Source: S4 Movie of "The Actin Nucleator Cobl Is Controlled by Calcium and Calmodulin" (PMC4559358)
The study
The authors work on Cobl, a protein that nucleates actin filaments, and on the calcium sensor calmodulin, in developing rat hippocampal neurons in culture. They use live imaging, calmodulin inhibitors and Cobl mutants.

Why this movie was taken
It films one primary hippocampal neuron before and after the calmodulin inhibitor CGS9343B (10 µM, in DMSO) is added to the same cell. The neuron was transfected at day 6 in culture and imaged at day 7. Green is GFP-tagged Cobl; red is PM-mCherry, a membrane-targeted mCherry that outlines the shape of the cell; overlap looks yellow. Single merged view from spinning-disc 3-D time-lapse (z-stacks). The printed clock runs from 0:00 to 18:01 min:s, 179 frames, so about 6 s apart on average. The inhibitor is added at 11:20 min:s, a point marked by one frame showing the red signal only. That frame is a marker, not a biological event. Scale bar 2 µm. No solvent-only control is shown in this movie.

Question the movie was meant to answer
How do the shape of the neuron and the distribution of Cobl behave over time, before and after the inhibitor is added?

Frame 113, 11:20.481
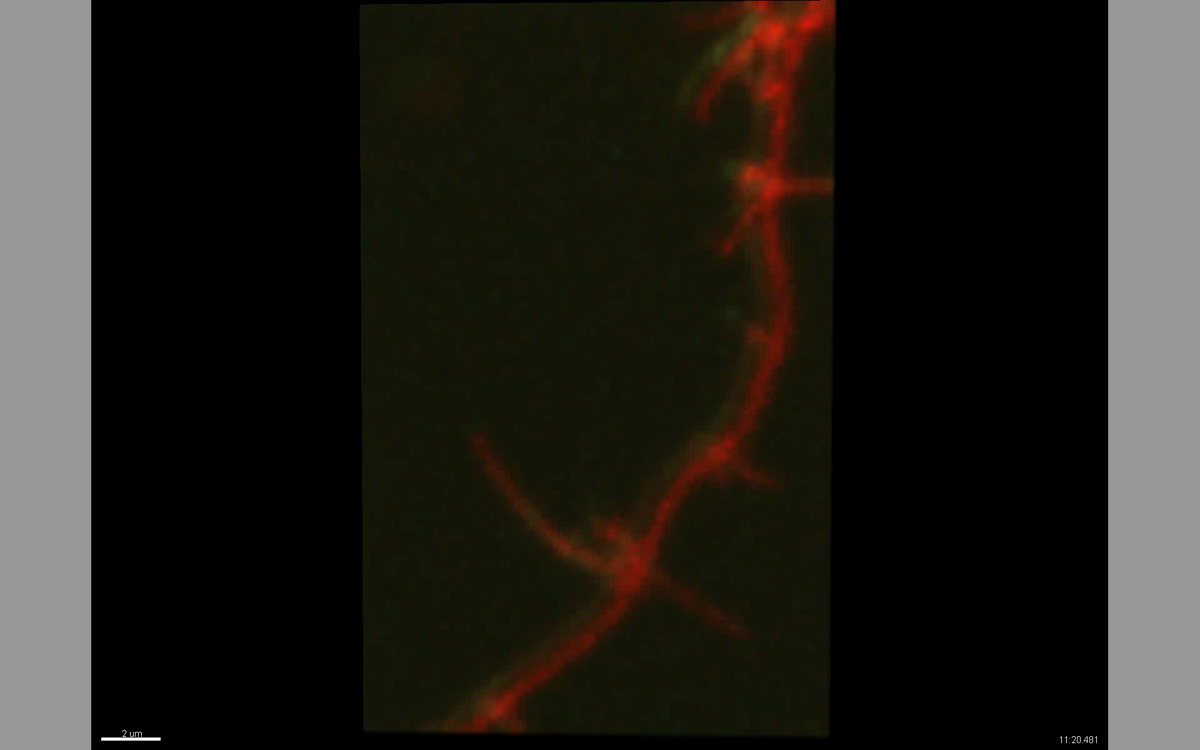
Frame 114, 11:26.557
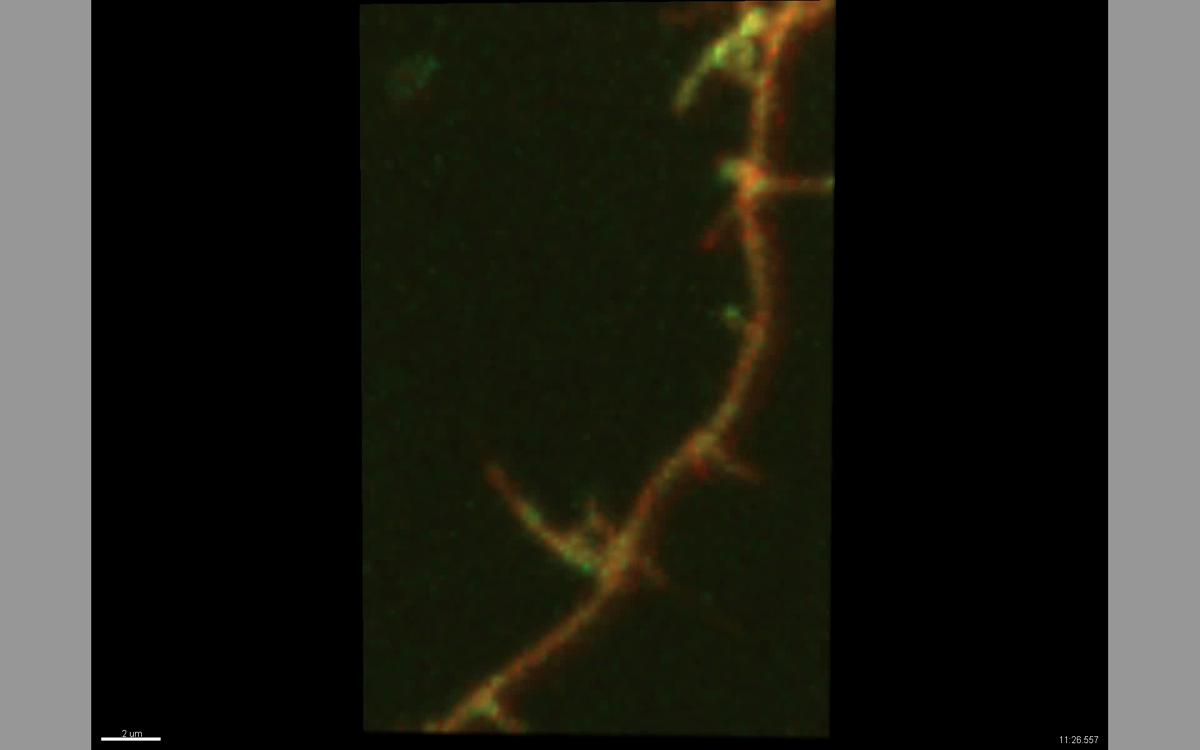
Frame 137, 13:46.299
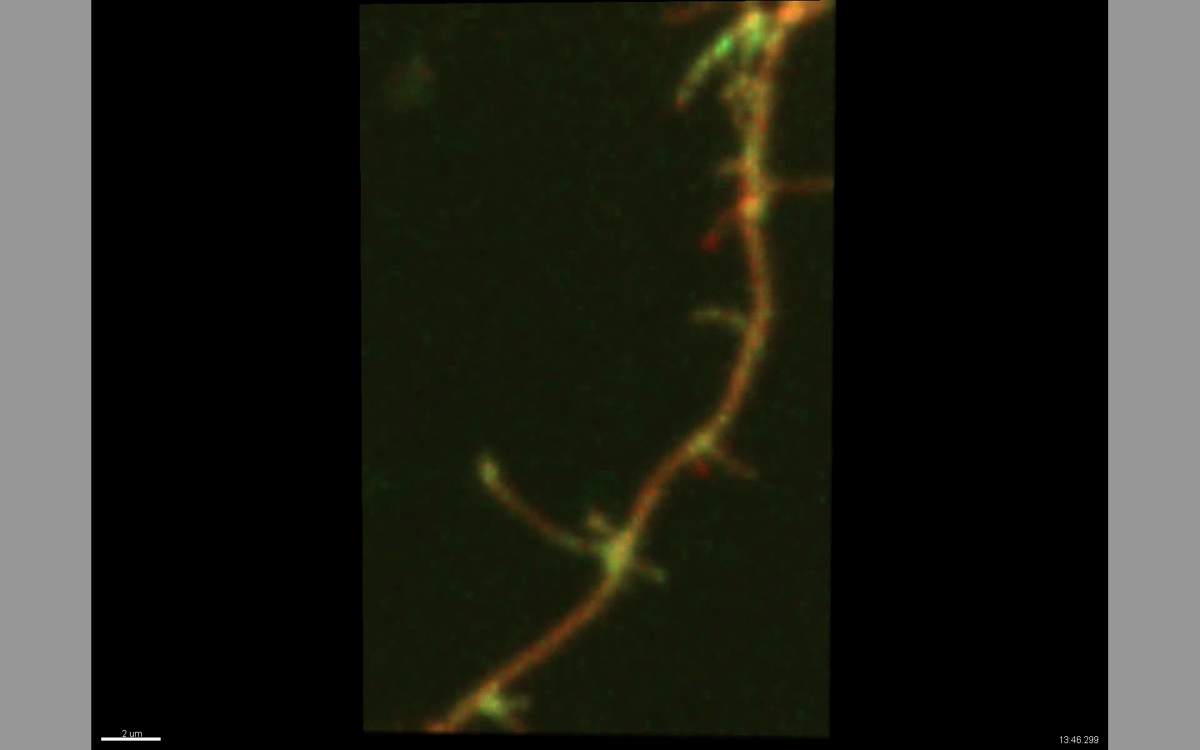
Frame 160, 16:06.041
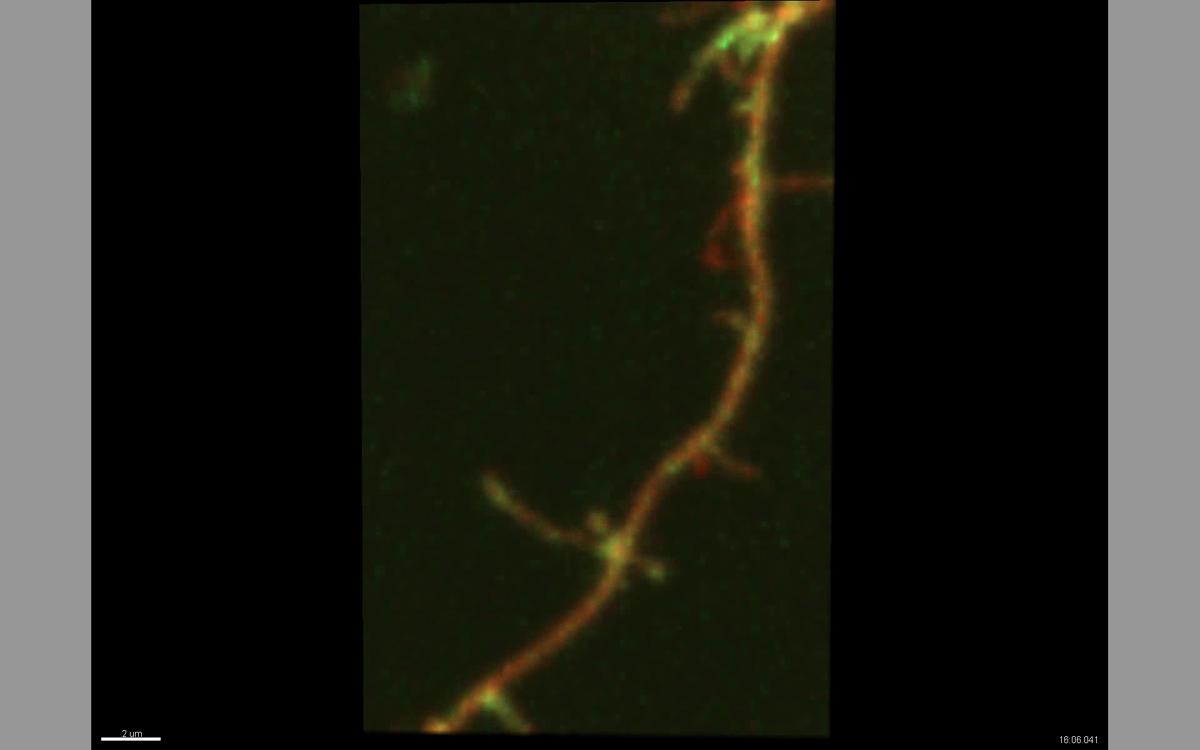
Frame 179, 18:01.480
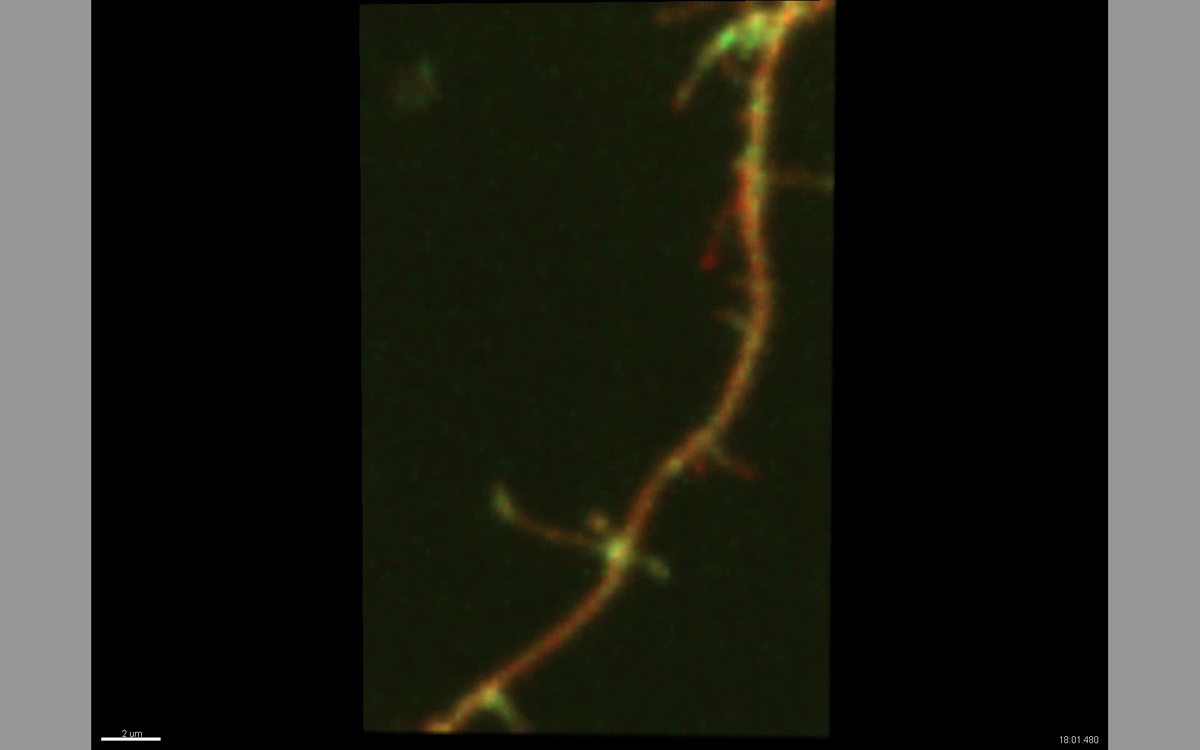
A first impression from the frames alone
After the inhibitor, protrusion growth and withdrawal both stall, so the arbor freezes instead of retracting. Seen: after the abrupt shortening at 11:26, most processes hold length and direction until 18:01. The main exceptions are the bud between the nodes, the lowest node and the Cobl-poor stub. Known: without new filaments, protrusions that turn over continuously would usually be expected to shrink. Inference: losing Cobl nucleation alone does not easily explain why withdrawal and swinging also slow. Calmodulin block may also reduce contraction or filament disassembly, for example through myosin light-chain kinase or calcineurin and cofilin, leaving old filaments in place. Disturbance from the addition, DMSO and light damage are alternatives, as there is no solvent control.

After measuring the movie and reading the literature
Calmodulin blocker quiets one neuron's side protrusions
In this one neuron, four of six tracked side protrusions held nearly still after a calmodulin blocker was added while two kept moving, a standstill the source paper already reports.

Before the inhibitor this dendrite is restless: side processes grow, swing and withdraw within minutes. Afterwards most hold their place. On registered frames, newly covered area per 24 s falls to 0.22 of its earlier value and vacated area to 0.28; the quietest minute before addition is busier than the busiest minute after it. Of six tracked processes in this one cell, four hold nearly still and two move. The observation stands, with limits.

First, only two of the four still processes slow sharply at the addition. The middle and top-left ones were already slow in the two minutes before it. Second, the freeze is incomplete: the bud grows and shortens, and the Cobl-poor stub, nearly constant in length beforehand, elongates late. Third, it is lopsided: over two minutes growth falls to 0.35 but withdrawal only to 0.52, and the left and middle processes slowly shrink. 'Mostly still, with slow net loss' is the better description. Fourth, the abrupt shortening at 11:26 lies across a 16-pixel jump of the field, so its speed is unknown if imaging paused. Frames are blends of neighbours; the Methods give 10 s intervals against the printed 6 s.

Ordinary causes are unlikely but not all excluded by this movie. Focus and brightness are stable, and whole-field growth does not decline beforehand. A smaller jump at frame 91 is followed by motility near normal. The three untreated movies still move at their ends, although S2 slows. No other movie contains inhibitor, so repetition cannot be tested.

The source paper states the finding: dynamic behaviour 'rapidly came to a standstill' and structures 'became static'. Fig 4I labels this same cell's protrusions as static, grown or shrunk, and Fig 4J supplies the missing DMSO control, for initiation only. The Primer repeats it.

I did not find growth and withdrawal split, or any account of why withdrawal slows. The reader's proposal of reduced contraction or disassembly has a precedent in growth cones, and a later paper notes that the drug probably acts through many calmodulin effectors. But there is no actin or myosin signal here. That less growth leaves less to withdraw is simpler and fits the asymmetry, yet it is equally untested. The finding is published; the mechanism is an open question this movie cannot settle.

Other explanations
1. A separate block of contraction or filament disassembly through other calmodulin targets (the first reader's idea), about 30%. For: withdrawal and swinging both fall; in Aplysia growth cones with turnover inhibited, the edge retracts unless myosin II is blocked first (PMC3281045). Against: no actin, myosin or cofilin signal here; withdrawal is spared more than growth; bud and stub still extend and shorten. Untested.
2. Solvent or handling, about 5%. For: a 16 px jump at addition; no solvent control in the movie. Against: DMSO does not change initiation in Fig 4J, and the jump at frame 91 (cause unknown) is followed by motility near normal (gain 1229, loss 890). Withdrawal after DMSO was not found.
3. Light damage or ageing, about 5%. For: the top-left and middle processes slow before the drug; S2 falls in its last quarter. Against: no decline in whole-field gain before addition and a step at it; S1 and S3 are most active in their last quarter.
4. Focus loss, bleaching or blending, about 2%. Against: sharpness, brightness and noise correlation unchanged; the same tracking detects bud and stub moving after the drug.

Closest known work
Nearest: PMC4559358 (opened, source). Same cell, same standstill, reported and annotated. All that is left as new is a measured split of growth and withdrawal in one cell and the late movement of the stub.
PMC4559444 (opened in passages, companion Primer): 'a rapid shutdown of filopodia dynamics'; same result.
PMC12098658 (opened in passages, JMY 2025): cites the source for 'a more static morphology' and says an effect of CGS9343B in control neurons most likely reflects a variety of calmodulin effectors; end-point assays.
PMC3281045 (opened in passages): Aplysia growth cones, blocked turnover gives retraction unless myosin II is inhibited first; a mechanistic analogue, different cell and drug.
PMC8282341 (searched within; no match for CGS9343B, CaM inhib or retract).
PMC4381785 and PMC3907062 (opened in passages): filopodia initiation and filopodial calcium; no such freeze in the passages read.
PMC10977973 (title and opening only) lists Chang 1995, filopodia retraction after local calcineurin inactivation; not opened. If it applied here it would predict retraction.

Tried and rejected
Raw frame differences: dominated by noise and blending. Registration in a check failed on an argument and was rerun. Tip speeds for bud and stub, and for the left process in frames 1-45, are unreliable because the farthest pixel switches; for bud and stub only lengths and images are used. Green/red ratio change along the shaft fell modestly, 0.19 to 0.13-0.16, and was already falling to 0.164 before the drug, so it is not used as evidence.

